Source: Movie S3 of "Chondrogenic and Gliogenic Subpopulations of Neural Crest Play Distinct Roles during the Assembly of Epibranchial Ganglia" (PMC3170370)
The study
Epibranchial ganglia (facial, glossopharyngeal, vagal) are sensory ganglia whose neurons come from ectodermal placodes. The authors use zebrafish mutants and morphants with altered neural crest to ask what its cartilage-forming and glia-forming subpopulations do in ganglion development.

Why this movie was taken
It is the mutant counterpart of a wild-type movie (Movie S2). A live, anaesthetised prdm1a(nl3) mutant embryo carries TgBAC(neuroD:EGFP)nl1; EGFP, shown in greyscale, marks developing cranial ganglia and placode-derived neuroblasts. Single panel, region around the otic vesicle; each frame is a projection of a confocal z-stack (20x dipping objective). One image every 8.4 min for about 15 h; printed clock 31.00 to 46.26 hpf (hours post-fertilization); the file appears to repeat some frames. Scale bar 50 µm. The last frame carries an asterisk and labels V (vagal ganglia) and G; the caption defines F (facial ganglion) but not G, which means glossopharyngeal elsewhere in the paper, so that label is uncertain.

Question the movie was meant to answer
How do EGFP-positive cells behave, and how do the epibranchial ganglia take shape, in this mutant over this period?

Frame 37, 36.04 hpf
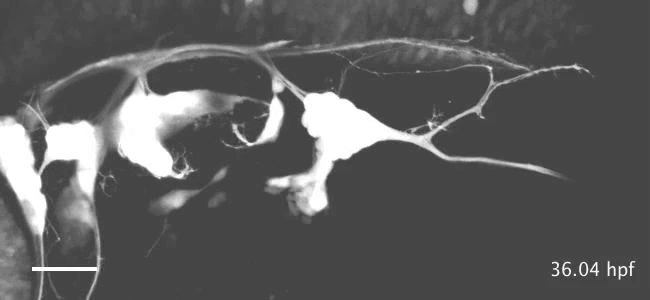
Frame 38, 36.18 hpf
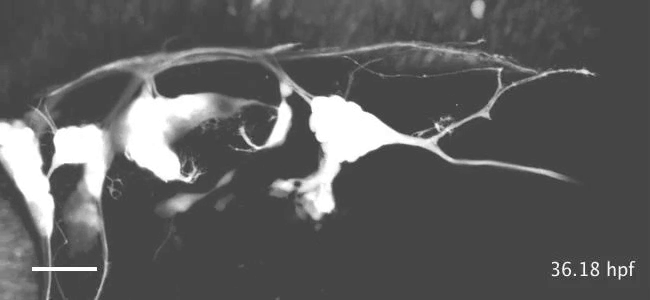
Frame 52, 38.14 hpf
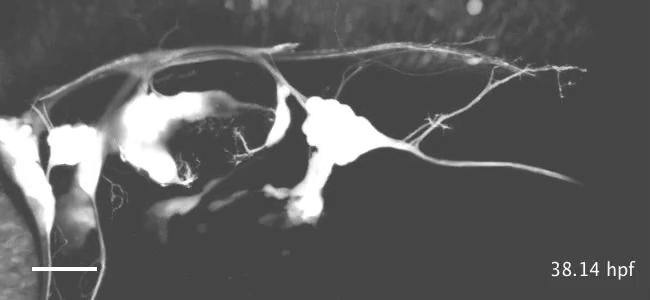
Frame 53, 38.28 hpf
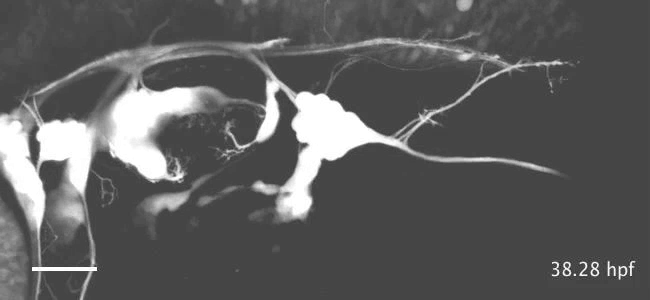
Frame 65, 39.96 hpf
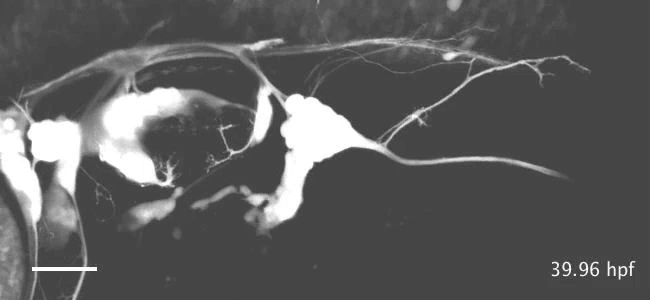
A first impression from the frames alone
The small twig cluster on the arbor shaft may be the growth cone of a second axon following the first, which then stalls. Seen: the notes treated the twigs near the base as exploration and pruning by one axon. Across the sheets the cluster instead moves outward along the shaft. By eye it is about 18 µm from the branch point near 36.2 hpf, about 38 µm by 41.4 and about 46-50 µm from 43 hpf on, where it stops. From about 37.9-38.3 hpf the shaft behind it is a split pair of fibres that rejoin near the cluster. Known: later axons often follow pioneers, and growth cones pause at choice points. Inference: a slow follower with a persistent complex tip travels on the pioneer and parks. Stretching of the shaft, or a true side branch carried outward, could also explain it.

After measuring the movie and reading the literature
The nerve fork slides back; the twigs stay
In one zebrafish embryo, a tuft of fine twigs that seemed to creep outward along a young nerve branch hardly moved at all; instead, the fork where that branch leaves the main nerve slid back toward the ganglion.

First, what could not be tested: no single fibre is labelled, so neither the mechanism nor the identity of the twig tuft is settled, and a wild-type measurement went against part of my reading.

Sensory fibres leave the posterior lateral line nerve just behind its ganglion as an arbor. The first reader saw a twig tuft travel outward along the arbor's shaft and then stop, and proposed a second axon following a pioneer and stalling.

The distance from the fork to the tuft does grow, from about 8 µm at 36 hpf to about 45 µm after 44 hpf, and a second strand runs behind the tuft. But the fork is the moving part. The tuft (1 of 1, in 1 mutant embryo) holds about 51-57 µm from the ganglion edge and shows no trend against a distal junction on the shaft in frames 37-80. It holds 26-32 µm from one unrelated cell and 27-30 µm from another. Against hindbrain texture it shifts about 11 µm, toward the ganglion and not outward, together with the distal junction, while the fork shifts 38 µm. The fork slows near 42 hpf, which is why the tuft seemed to park. Shortening between fork and ganglion totals about 50 µm, but its first 7 µm, before frame 13, comes from the ganglion and not the fork. Two small trends run against a perfectly fixed tuft: a borderline lengthening to a mid-shaft spur in frames 37-46 and a slight shortening to the distal junction after frame 80.

In the wild-type movie fork sliding recurs, more weakly: fork 1 to ganglion shrinks 1.36 µm/h (1.15-1.51) and the second fork also approaches, though on only 15 frames; both move relative to hindbrain texture faster than the ganglion does. Late readings there turn back to 71-73 µm, unexplained. The fixed twigs do not recur: wild-type twigs below the nerve travel with the fork. Later movies show branches at or near the ganglion edge, an end state only. With one embryo per genotype, no mutant effect can be claimed.

Unzipping of adhering fibres is my inferred cause for the mutant; sliding of one branch zone is a serious rival, and the wild-type twigs favour it. Sliding junctions between axon shafts are known from mouse olfactory explants, the nearest paper I opened. What is left as new is a fork moving over hours in a living embryo. The source text passages, all figures and the table do not mention it, and my searches found no report of it. The first reader's migration is rejected; the remainder is modest.

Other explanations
1. A follower growth cone migrating outward, then parking (first reader): against, no outward movement in any of the landmarks with a long record; its stop near 43 hpf coincides with the fork slowing. About 3%.
2. The tuft as tip of a second axon already stationary by about 32 hpf: not excluded, two strands proximal and one distal. About 40%.
3. The tuft as a side branch of one existing fibre: equally compatible; about 50%. Choosing between 2 and 3 needs single-cell labelling, which cannot be done here.
4. Even stretching of the shaft: against, cluster/shaft fraction rises 0.12 to 0.46 while cluster-D2 does not lengthen. About 2%.
5. Ganglion growing over the nerve or saturation artefact: explains only the first approximately 7 µm (frames 1-13); later the fork also leaves two independent cells. About 3% as the whole explanation.
6. Sliding of a single neuron's own branch point, without unzipping: fits the fork data and the wild-type twigs; about 30%.
7. Projection or rotation: 2D distances only; makes rates uncertain but poorly explains one segment shortening with stable neighbours. About 4%.

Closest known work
PMC5478281 (opened by passages), axon shaft zippering: the nearest. Same: junctions between axon shafts slide without growth cones, and tension favours unzippering. Differs: mouse olfactory explants in culture, mostly zippering; its digest asks for observation in developing animals. Left as new: one lateral line fork in living embryos moving toward the ganglion over hours, with the mechanism not shown. PMC5561127 (opened by passages), retrograde axon extension: cell bodies leave fixed tips; here the tuft-ganglion distance is steady, so not the same. PMC12848573 (opened by passages), pLL defasciculation at set points in regeneration: same nerve, no sliding fork in passages read. PMC4699001 (abstract only): zippering model in culture.

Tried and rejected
Withdrawn after a check: I first read, by eye, that wild-type twigs stay in place; measured, ganglion-to-twig shrinks -1.84 µm/h (-2.28 to -1.40) and twig-to-fork stays about 14 µm. Fractional position alone was rejected as a test: it changes, which would have looked like support for migration. Wild-type fork detection gave 75 of 86 frames for fork 1 and only 15 for fork 2; late frames 110-117 read 71-73 µm after 64 at frame 99, from twigs at the notch or a real return, not resolved. D2 snapping jumped near frames 25-28 and 59-62. A wild-type follower growth cone as positive control could not be tracked with confidence, although side strands merge with the first branch by frames 44-58; so the assay is shown to detect moving structures only through the fork itself.

